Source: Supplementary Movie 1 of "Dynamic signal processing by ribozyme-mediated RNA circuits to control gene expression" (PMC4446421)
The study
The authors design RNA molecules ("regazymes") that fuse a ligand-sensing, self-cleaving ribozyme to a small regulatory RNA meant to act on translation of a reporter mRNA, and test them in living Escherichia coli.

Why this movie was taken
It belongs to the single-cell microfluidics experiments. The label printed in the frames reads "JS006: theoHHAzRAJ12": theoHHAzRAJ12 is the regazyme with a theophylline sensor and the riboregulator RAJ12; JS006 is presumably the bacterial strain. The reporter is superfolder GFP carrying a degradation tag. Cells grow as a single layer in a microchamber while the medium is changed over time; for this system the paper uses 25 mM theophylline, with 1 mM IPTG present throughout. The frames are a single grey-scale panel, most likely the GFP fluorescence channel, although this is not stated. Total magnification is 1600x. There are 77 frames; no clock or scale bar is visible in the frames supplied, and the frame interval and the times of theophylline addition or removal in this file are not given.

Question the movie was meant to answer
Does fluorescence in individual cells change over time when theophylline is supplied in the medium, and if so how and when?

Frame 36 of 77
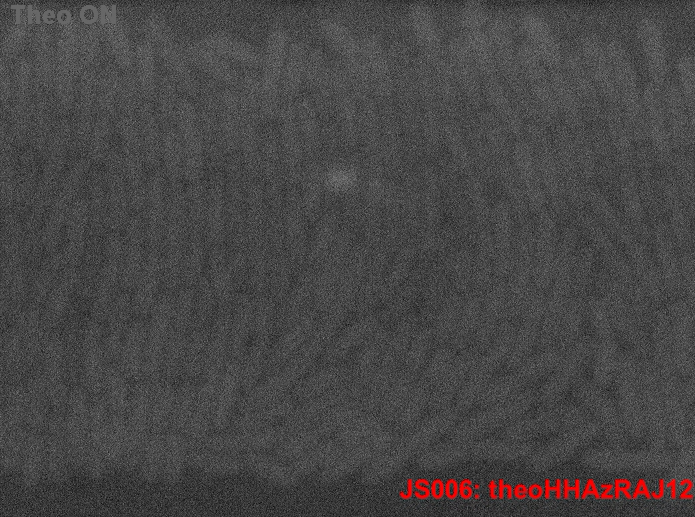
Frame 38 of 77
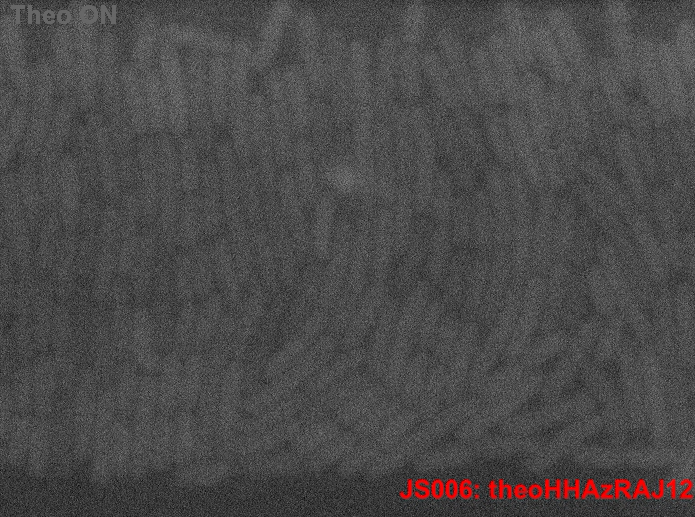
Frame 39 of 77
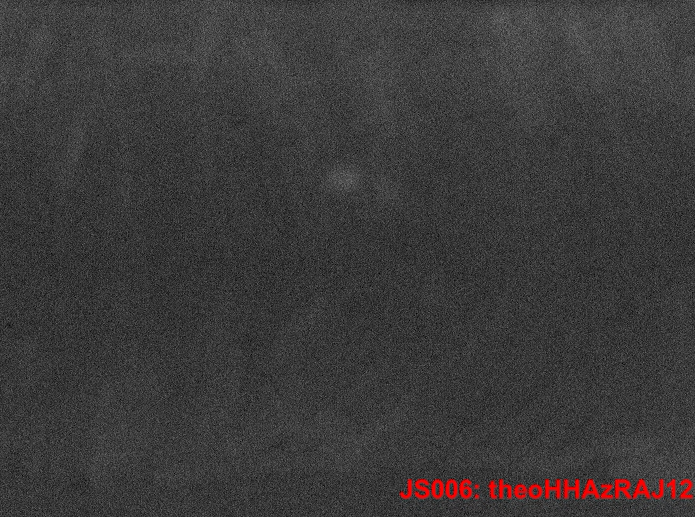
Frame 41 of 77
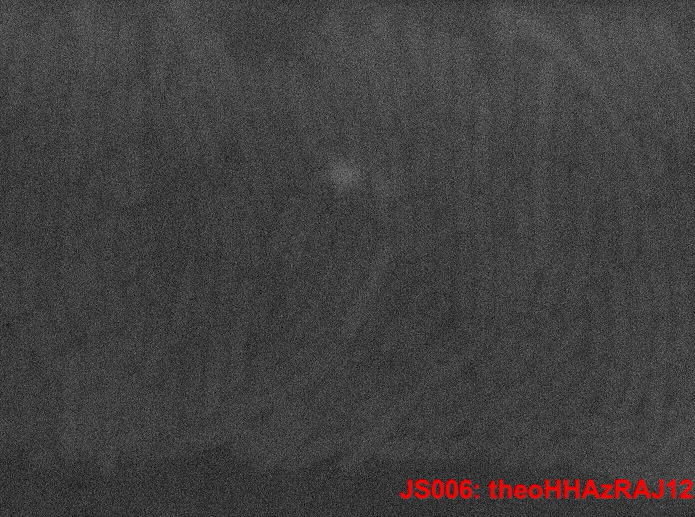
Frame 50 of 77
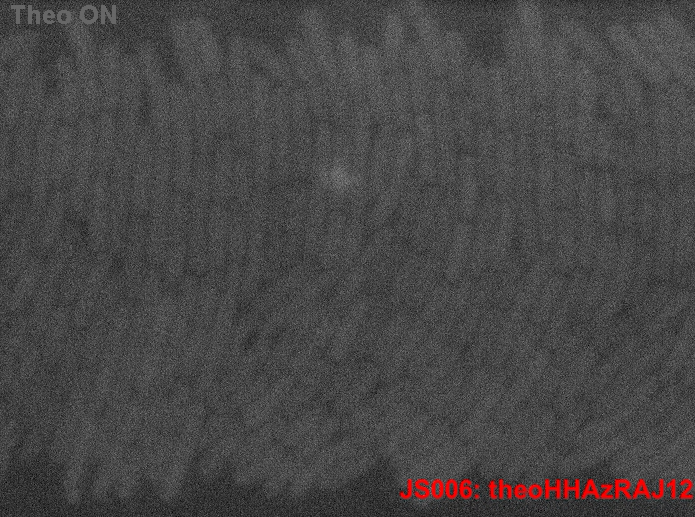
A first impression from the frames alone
The light follows the drug almost immediately both ways, raising the possibility of redox-sensitive autofluorescence. Seen: weak light rises in the frame where the label appears, becomes clear one to two frames later, and largely disappears in the frame where the label goes. The interior falls to or below its earlier level at frame 39. Established: riboregulated GFP needs cleavage, translation and maturation to appear, and decay to disappear. Oxidised flavins fluoresce green and dim when reduced. Inference: part of this weak signal might be flavin autofluorescence that rises when 25 mM theophylline slows metabolism and dips when metabolism surges at withdrawal. This would explain the fast switching, the undershoot and the rebound together. It is a speculative alternative to a pure RNA-switch reading, and the channel is not confirmed.

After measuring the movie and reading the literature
Theophylline glow: reporter switching, flavin glow untested
In three of three drug pulses the bacteria brighten over two to three frames and darken within one, but a frame probably spans roughly half an hour, long enough for the paper's fast-degrading green protein to be made and destroyed, so speed alone does not call for natural flavin glow, although no GFP-free control exists to exclude it.

No GFP-free or inactive-regazyme cells were filmed, so the source of the light cannot be tested directly here. What is seen is one chamber through three theophylline pulses.

In 3 of 3 pulses the layer brightens by about 9-12 grey levels, against a scatter of 0.64, and darkens when the label goes. The first reader's "almost immediately both ways" is half right: the label frame carries only 15%, 7% and -18% of the rise, which takes two to three frames, whereas the fall is complete in one. A rebound follows in 3 of 3. The undershoot is weaker: 3 of 3 in raw level, 2 of 3 after subtracting the cell-free margin. That margin shows no step with the label, and the debris spot keeps its contrast, so lamp and gross focus changes are unlikely.

The flavin argument rests on the switch being too fast for a protein. The supplement gives an 8 h drug cycle; the movie's cycle is 14 frames with the same ON fraction. If it is that experiment, a frame is about 34 min, and the rebound suggests 15-35 min. With GFP loss near 12 min and RNA half-life near 2 min, turnover fits within a frame. Against this clock, Methods say 7 min imaging, and the rise is slow for 34 min frames.

The closest control is in the supplement: with the same strain, dose and dye, the RR12 system shows at most about 0.3 units in its first 50 min, 2 of 2 pulses, against about 1.1 at once for RAJ12. A drug effect on autofluorescence should appear in both, though equal exposure is not stated. The catalytic mutant is flat to 4 mM. Published stress autofluorescence takes hours and needs protein synthesis.

One result goes against me. In bulk, mutants that cannot bind theophylline still read higher with it, 8 of 8 pairs in Fig. 4 and 4 of 4 for RAJ12Cm, though not for RR12Cm. Some non-regazyme effect of theophylline is therefore likely in plates; its size at 25 mM in the chip is unknown. I also withdraw my earlier hint of slowed growth, which vanished after contrast matching.

In the aTc movie the red tracer does leak into the displayed channel: margin 30 to 59 in one frame. No such step occurs here.

The switch and rebound are plotted in Fig. 6E and Suppl. Fig. 17; the model figure shows only ON steps. I judge reporter switching 75% likely as the main signal and flavin about 6%.

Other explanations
1. Flavin autofluorescence. Main signal about 6%; minor contributor, including dip and rebound, about 18%. For: weak signal; no GFP-free control; theophylline raises the bulk signal of non-binding mutants 8 of 8. Against: RR12 shows no fast step, 2 of 2 pulses; RR12Cm shows no consistent rise and RAJ12AGm is flat; in PMC6092379 green autofluorescence rises over 1-3 h of bactericidal stress and needs protein synthesis.
2. Generic non-flavin theophylline effect (growth, per-cell normalisation, leaky expression). Main about 9%, contributor about 25%. For: Fig. 4 mutants. Against: RR12 in the chip; after matching ON contrast to OFF, consecutive ON frames match no better (0.27-0.32) than OFF frames (0.24-0.33), so slower growth in drug is not shown; the test has little power.
3. Sulforhodamine B bleed-through. Main about 7%. For: seen at the inducer edges measured in the aTc movie, e.g. feeding channel 37 to 92 and margin 30 to 59 at frames 45-46. Against: no margin step in 3 of 3 theophylline pulses, and no step in RR12 with dye. Dye bound to or inside cells without margin signal is not excluded.
4. Focus, lamp or display. About 3%. Margin and debris spot argue against.

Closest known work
PMC4446421 (opened; source): plots the same switch and rebound, attributes the switch to RNA-triggered GFP. What is left: the rebound is unexplained in the text read. PMC6092379 (opened in part; nearest for the flavin idea): green flavin-type autofluorescence of E. coli rises under stress; differs in agents, hours, need for protein synthesis, no theophylline or reversal. PMC9231254 (abstract only): flavin autofluorescence as metabolic readout in Cupriavidus. No paper on theophylline-locked E. coli autofluorescence turned up in my searches, which are limited to open titles and abstracts.

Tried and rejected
Dye bleed-through in the main movie: no margin step, 3 of 3 pulses; the same measurement finds it in the aTc movie. Lamp or gain step, gross defocus: not supported. Interior-only dip: row means all fall between frames 38 and 39 within the cell layer, by about 13-21 levels. Growth slowed by theophylline: the uncorrected match looked higher in ON frames (0.42-0.59 mostly), but the difference vanished after contrast matching, so I withdraw it as evidence. Margin-subtracted undershoot: fails in pulse 2. Frame clock from cell motion: inconclusive.

